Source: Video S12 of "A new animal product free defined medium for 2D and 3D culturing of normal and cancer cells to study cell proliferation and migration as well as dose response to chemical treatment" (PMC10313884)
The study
The authors present a serum-free culture medium of defined chemicals and human proteins, and test its use with normal and cancer cell lines in several assays, including growth curves, drug dose response and time-lapse imaging.

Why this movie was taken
Besides flat plastic, spheroids were seeded on a single layer of parallel electrospun polycaprolactone (PCL) fibres, meant to mimic collagen fibres of the extracellular matrix. Here the spheroids are human pancreatic cancer MiaPaCa-2 cells alone, untreated, in the defined medium. They were formed over 5 days on a shaker and left on the fibres for 24 h, then about 2 h of equilibration, before imaging. Single-panel phase contrast (HoloMonitor M3, 10x objective, 37 °C), greyscale, with no fluorescent marker. One image every 10 min for 72 h; no clock or scale bar is seen in the first and last frames.

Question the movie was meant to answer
How do the cells of a spheroid behave over time on parallel fibres in this medium, and do they move, singly or together?

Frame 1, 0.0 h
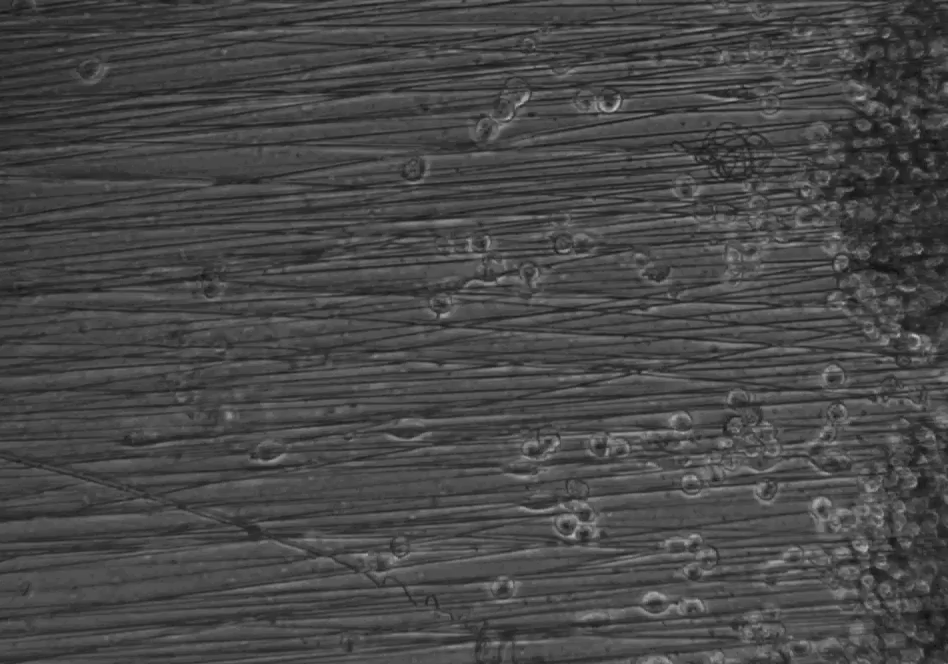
A spheroid of MiaPaCa-2 pancreatic cancer cells sits on aligned PCL fibres, which offer long, narrow tracks for adhesion, much as bundled collagen does around a tumour. In other work, cells on such tracks anchor through integrins, and actin polymerisation and myosin contraction stretch and pull them along the fibre axis, a response called contact guidance. MiaPaCa-2 cells are known to carry mutant KRAS and p53 [PMC4756684] and are classed as poorly differentiated and quasi-mesenchymal [PMC11640004], although E-cadherin has been detected in them [PMC4756684]. Weak cohesion and single-cell escape are therefore plausible but not assured. The experiment asks whether cells leave the spheroid in defined, serum-free medium, and whether they go alone or as a connected group.

After 24 h on the fibres, the cell mass is still dense and multilayered, too thick to resolve its interior, but its margin is a loose heap of round cells rather than a smooth, compacted sheet. Dozens of cells already lie beyond it, singly or in small clusters, and become sparser with distance. Most are round and phase-bright at the rim, so they are probably weakly spread; a few are spindle-shaped along the fibres, which suggests adhesion and early guidance. One frame cannot show whether the outlying cells migrated there or were shed during seeding, nor whether every round cell is viable.

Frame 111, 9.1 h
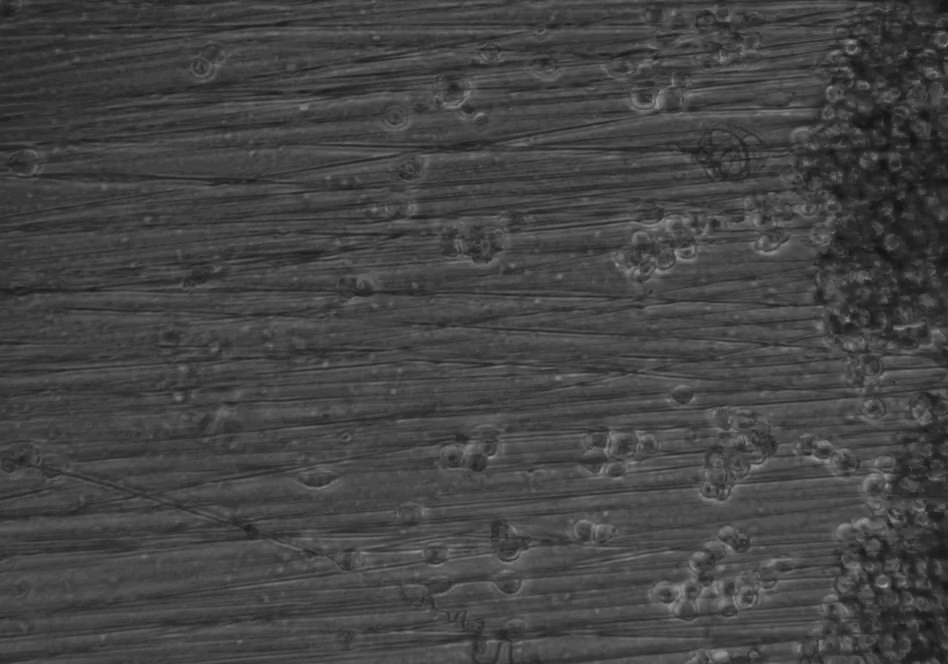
The cells are mostly regrouping rather than streaming outward. Scattered neighbours come together over several hours into compact clumps, leaving barer fibre between them, and one chain links a clump back toward the main mass. Near the lower lobe, a loose patch at 3 h has tightened into a single cluster by 6 to 8 h. The lower lobe's loose edge also draws inward, by one to two cell diameters over the first 3 to 4 h, while the upper lobe roughly holds its line and tightens. Cell-cell adhesion is therefore stronger than the weak cohesion I suggested earlier. Probably, motile cells meet, stick and pull together by actomyosin contraction, while their grip on the fibres stays modest, since most remain round and clumps span several fibres.

Single cells still travel, spindle-shaped while they run and round when they pause. One runs away from the spheroid between 1.5 and 4.6 h, then slows; another, nearly still until about 4 h, moves toward it. A third runs about nine cell diameters outward between roughly 4.7 and 7 h, pauses, and is already partway back by 9.1 h. Fibres thus set an axis of movement, without a fixed outward direction.

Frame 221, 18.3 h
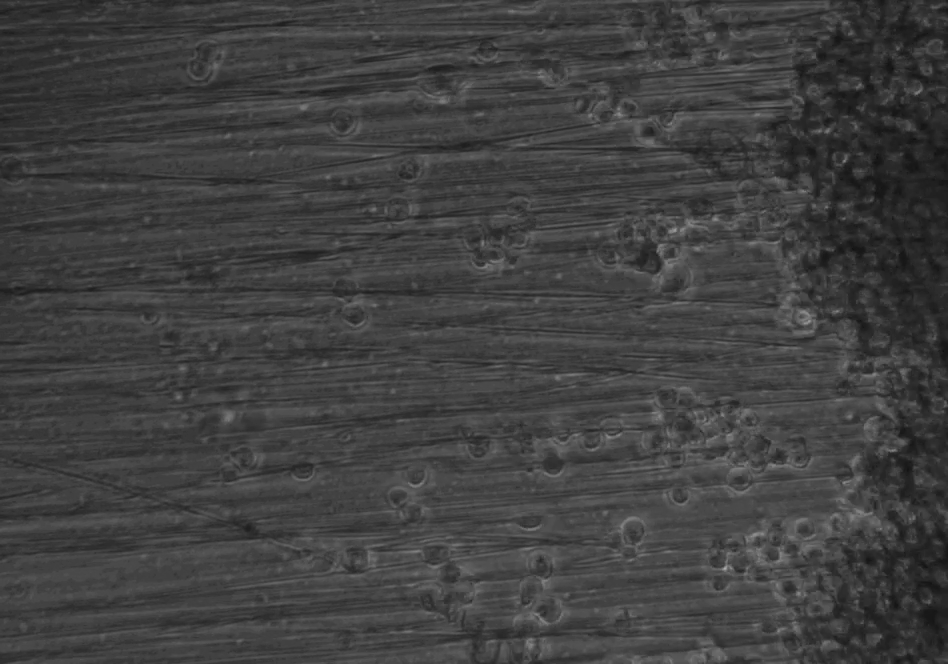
The spheroid is now expanding as a connected front: against fixed fibre landmarks, both lobes' margins move outward by roughly one to three cell diameters, and the notch between them fills with packed cells. Several processes could contribute: division inside the mass, settling and spreading of its upper layers, active crawling, or recapture of cells nearby. These frames do not resolve divisions in the mass or separate the options.

Ahead of the front, clumps prove temporary. The clump between the lobes loses its chain to the main mass by about 13 h, tightens around 15 h, then loosens until single cells are distinct again. The group below it scatters by 12 to 15 h, and some of its cells are in contact with the lower lobe's edge at 12 to 14 h, so recapture probably does contribute. I overstated cohesion earlier; the contacts are probably weak and reversible, whichever adhesion molecules make them.

A few outlying cells stretch along the fibres at 13.7 to 16.8 h, but most are round at 18.3 h, so contact guidance seems intermittent, probably because adhesions do not persist.

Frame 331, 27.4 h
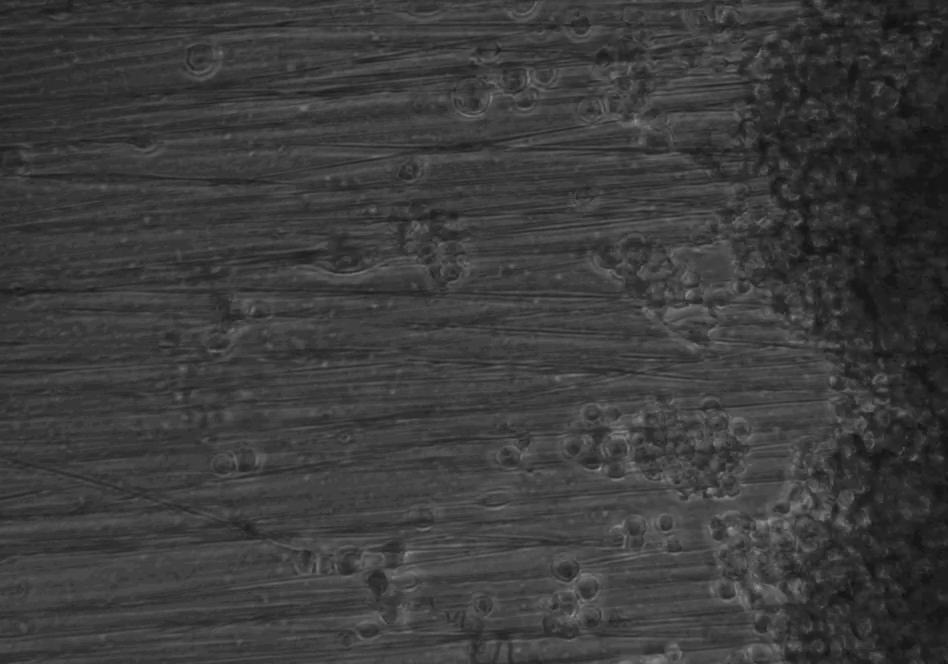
The spheroid keeps expanding as a connected mass, its margin advancing another one to two cell diameters in most places. Outward pressure from growth or settling, as well as crawling, could drive this; divisions are still not resolved.

Contacts ahead of the front form and break within hours. The large group between the lobes nearly bridges to the main mass by 24.4 h, then separates and rounds into a compact cluster by 27.4 h. Cell-cell cohesion probably wins locally over adhesion to fibres. In the group above it, cells stretch across the fibres at 24.4 h and obliquely by 25.9 h, so attachment to neighbours can override contact guidance.

Beside the upper lobe, cells leave the area of its edge from about 24.3 h, stretch out along the fibres, and merge with a small outlying group by about 25.8 h. The enlarged group then shifts about three cell diameters farther out by 27.4 h. A large spindle cell stretched along the fibres emerges from its outer side and may be pulling. Uniform drift is unlikely, because a round cell nearby stays put. Movement is thus sometimes collective and outward, and it can start with recruits from the spheroid's edge.

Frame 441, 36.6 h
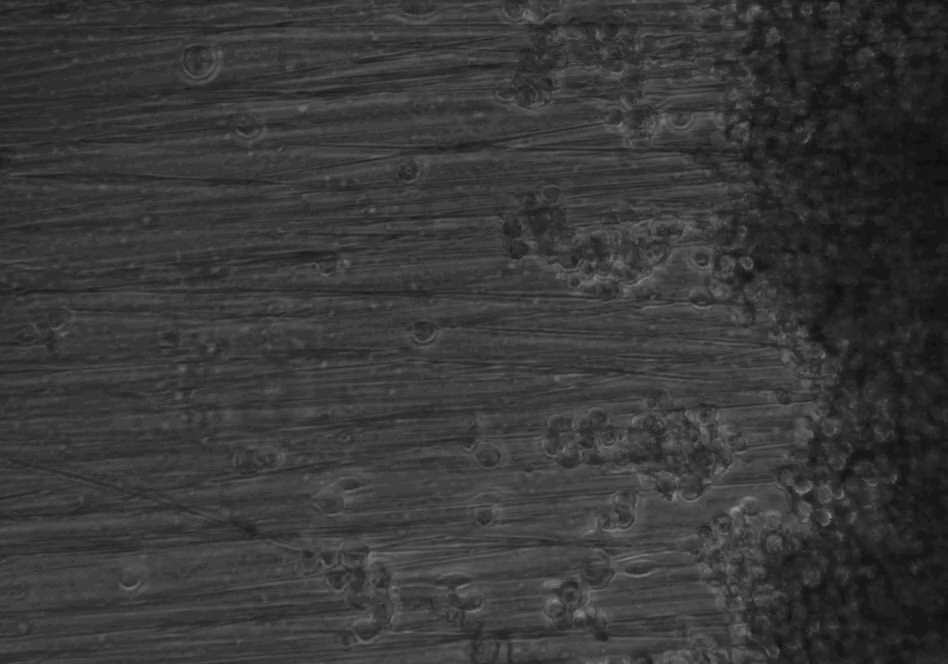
The spheroid advances more slowly now, by roughly one cell diameter, while its dense interior widens toward the rim. More cells are probably stacked near the edge, through proliferation or rearrangement, but the interior is too thick to show which.

The outlying group and its leader part company. The large spindle cell detaches just after 27.4 h and runs on alone along its fibre, about twelve cell diameters in 2 h, leaving the field by about 29.7 h: a clear single-cell escape under contact guidance. As it goes, the group springs back within about an hour, ending slightly nearer the spheroid than it began. Loss of the leader's pull followed by elastic recoil probably explains this. Uniform drift fits poorly, since the leader and the group move in opposite directions while a nearby round cell stays put.

The group then holds roughly in place while cells nearer the spheroid reconnect to it, forming an almost continuous chain to the main mass by 36.6 h. The large clump in the notch keeps its cohesion and stays separate. Spindle cells still lie along the fibres here and there, but neighbour contacts dominate.

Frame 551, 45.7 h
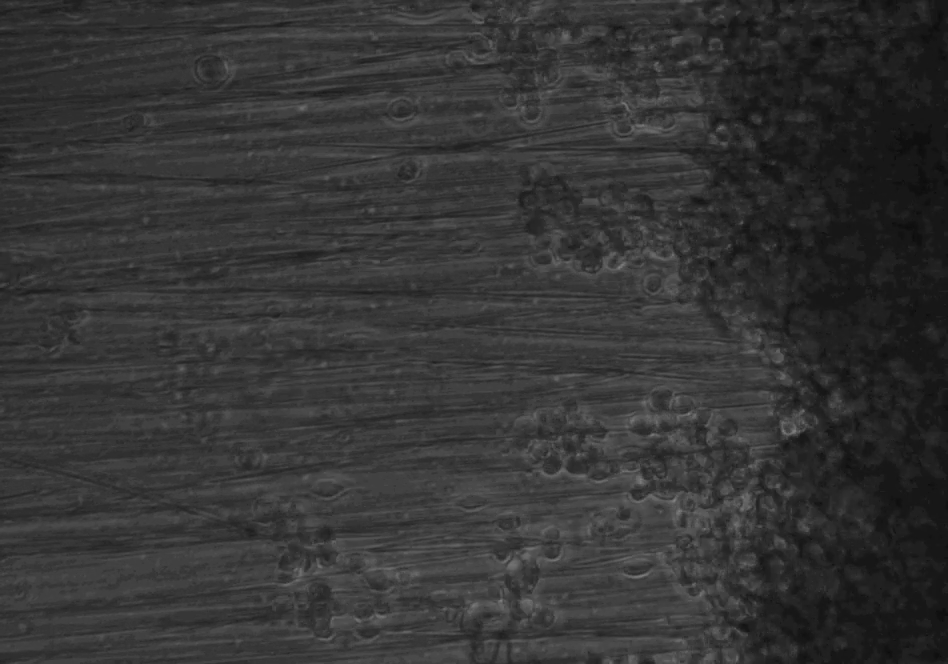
The spheroid now grows partly by recapturing cells it had faced across bare fibre. The clump in the notch, separate at 36.6 h, meets the lower lobe's edge by about 39.7 h and is broadly joined to it by 41 to 43 h, while its outer cells open a gap from the rest. The group above it, which includes the cells that had recoiled earlier, packs against the upper lobe over the same hours, so that excursion ends in recapture. The margin itself also advances, by one to two cell diameters in most places, so recapture is one contributor; growth or settling may still supply cells from behind.

A different outlying group, out beyond the lower lobe where one fibre crosses the others obliquely, shows the opposite tendency. It changes little overall until 44.2 h, its chain toward the spheroid breaking and re-forming while a few neighbours join it, then shifts about two cell diameters outward by 45.7 h. A nearby single round cell stays fixed, which argues against uniform drift, but lasting migration is unproven. One spindle cell near the lower lobe stays aligned yet barely moves: contact guidance can orient a cell without carrying it outward.

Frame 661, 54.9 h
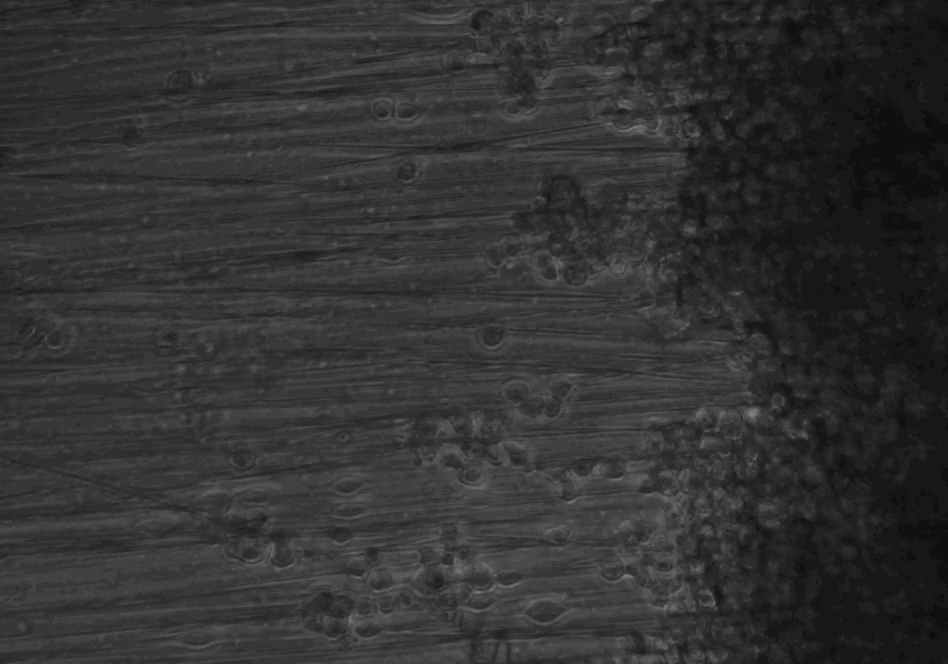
The clump the spheroid had partly recaptured now splits between retention and escape. Its inner cells pack into the lower lobe, while the outer cells stay near their place until 53.4 h. By 54.9 h they have scattered: most lie about three to four cell diameters farther out, trailed by a string of cells reaching back toward the lobe. A neighbouring round cell stays fixed, so uniform drift fits poorly; loss of weak cell-cell contacts plus traction along the fibres is more likely, though a single late frame cannot show that it lasts.

The outlying group beyond the lower lobe moves farther out until about 50 h, then slips back only about one cell diameter, so its displacement has so far persisted, unlike the upper group's recoil. More spindle cells lie along the fibres around it, suggesting stronger contact guidance.

Proliferation is now visible outside the mass. One isolated round cell splits into two equal, smaller cells between 47.2 and 47.7 h. Another, spindle-shaped until 47.7 h, rounds up by 48.0 h and divides by 48.5 h, its daughters lying along the fibre axis: the rounding and symmetric split are those of mitosis. The main margin advances only about one cell diameter.

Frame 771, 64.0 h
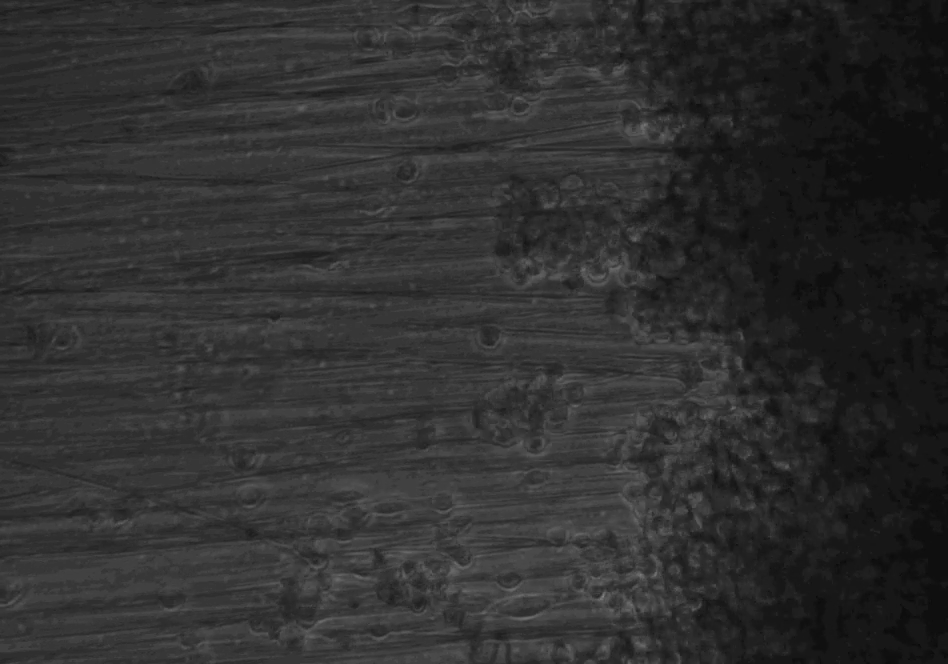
Part of the outlying group now escapes collectively. At about 60.8 h its outer cells gather into a compact cluster of several cells, detach, and travel outward along the fibres at about four cell diameters an hour, with a thin process reaching ahead of them at about 62 h. They cover roughly eight cell diameters by 63.0 h and leave the field by about 63.5 h, while the denser half left behind and nearby round cells stay roughly in place. Active traction by the cluster explains this better than drift.

The spheroid's margin continues outward at about its previous pace, by one to two cell diameters in most places and by three to four at the upper side of the notch, where cells spread onto bare fibre. The group beside the upper lobe packs into a blunt, multicellular projection continuous with the main mass. Growth and crowding behind the edge probably contribute, since the dense interior also widens, but individual divisions there remain unresolved.

The scattering at 54.9 h was not lasting outward migration: by 56.4 h those cells have drawn back with neighbours into one clump. It loses its string to the lobe and stays separate, tightening by 62.5 h and loosening slightly by 64.0 h. Cohesion within the clump probably outcompetes fibre traction, while its link to the spheroid fails.

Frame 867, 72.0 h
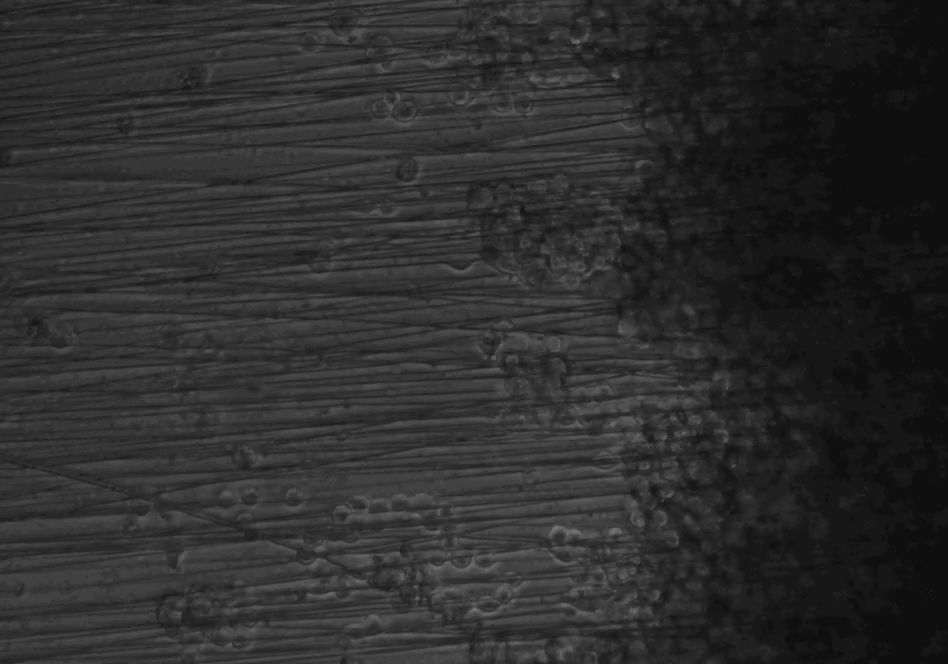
The spheroid's outer margin now nearly stops: the lower lobe and notch stay near their earlier limits, and the attached projection beside the upper lobe extends only about one cell diameter. The dense zone behind it still creeps toward the rim, at close to its earlier pace, so cells are probably piling up behind the edge rather than spreading past it. The fibres come into sharper focus after about 67 h, so rounder-looking cells at the margin are weak evidence of rounding, but the dense zone advances before and after that change.

The detached clump loosens from 66.7 h, then regathers by 72 h about one to two cell diameters across the fibres, touching a formerly isolated round cell. Reversible cohesion again probably overrides contact guidance.

Farther out, the denser half of the outlying group, left behind by the cluster that escaped, gradually moves about four cell diameters away and ends compact, while its inner neighbours and a nearby round cell stay put. That makes a second collective move outward from this group, though its persistence is untested. The large spindle cell is no longer identifiable. Over 72 h, the spheroid mostly expands as a connected mass, while outlying cells move singly or in groups, most of them reversibly.

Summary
The spheroid is a multilayered mass of MiaPaCa-2 cells whose edge and shed neighbours balance two kinds of attachment: to each other and to the fibres. At 0 h its margin is a loose heap of round cells, with dozens more scattered beyond it. By about 9 h neighbours gather into clumps, and the lower lobe's edge has first drawn inward. From then on the spheroid spreads as a connected front: fastest from 9 to 27 h (nearly two cell diameters per 9 h), slower to 37 h (about one), then one to one and a half per 9 h until about 64 h, after which the outer margin nearly stops while the dense zone behind it still creeps outward. The margin gains roughly eight to ten cell diameters over 72 h, partly by recapturing nearby cells (about 40 to 43 h). Growth, settling and crawling probably contribute too, but their shares are unresolved.

Ahead of the front, clumps form, loosen and regather within hours, suggesting weak, reversible cohesion. Most cells stay round and only some align along fibres, so contact guidance appears intermittent. When it does take hold, movement is fast: a spindle cell leaves the field alone at about 29.7 h, and a compact cluster leaves together at about 63.5 h. Two outlying cells divide, near 47.5 and 48.3 h.

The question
The movie answers largely yes. Cells move, both singly and together. The main behaviour is collective: the connected margin advances at 18.3, 36.6, 54.9 and 64.0 h. Single cells run along the fibres in either direction (one goes about nine cell diameters out between 4.7 and 7 h, then turns back), and a spindle cell escapes alone at about six cell diameters an hour. Small groups also travel: one beside the upper lobe goes out and recoils, and another beyond the lower lobe sends a cluster out of the field and then moves its remainder about four cell diameters outward by 72 h. Fibres set the axis of these runs but not a fixed direction.

The movie cannot separate migration from growth or settling within the front, because the interior is opaque and cells are unlabelled. The paper's Video S6 shows MiaPaCa-2 spheroids without the fibres: there, edge cells spread as a broad layer of separate, flattened cells with varied orientations, which suggests that the fibres change how cells leave. The imaging mode differs, however, and without another medium this movie cannot show what the medium contributes.

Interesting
1. Clumps repeatedly assemble and loosen, sometimes extending across fibres. Contacts may be weak and contractile, with traction and cohesion closely balanced. The behaviour is clear; the mechanism is a guess. Blocking myosin II or candidate adhesion molecules such as N-cadherin or E-cadherin, with a membrane label, would test it.

2. Two outlying groups end differently. The upper one is joined by cells from the spheroid's edge, moves out behind a large spindle cell, then springs back as that cell detaches and runs on alone. The lower one sheds a compact cluster that moves away together at about four cell diameters an hour. The leader may hold the upper group under tension. Confidence in the movements is high, in the mechanism low. Measuring fibre deflection or cutting the leader free with a laser would help.

3. One round cell well ahead of the front stays at nearly the same place from 0 to 72 h, and the daughters of the first division, at 47.2 to 47.7 h, are still side by side at 72 h, whereas spindle cells nearby travel many cell diameters. Round cells may be poorly motile because they barely grip the fibres; the fixed single cell may be dead, but the dividing one was not. Confidence in their positions is high, in the cause low. A viability dye, cell-cycle reporter and adhesion staining could distinguish these.

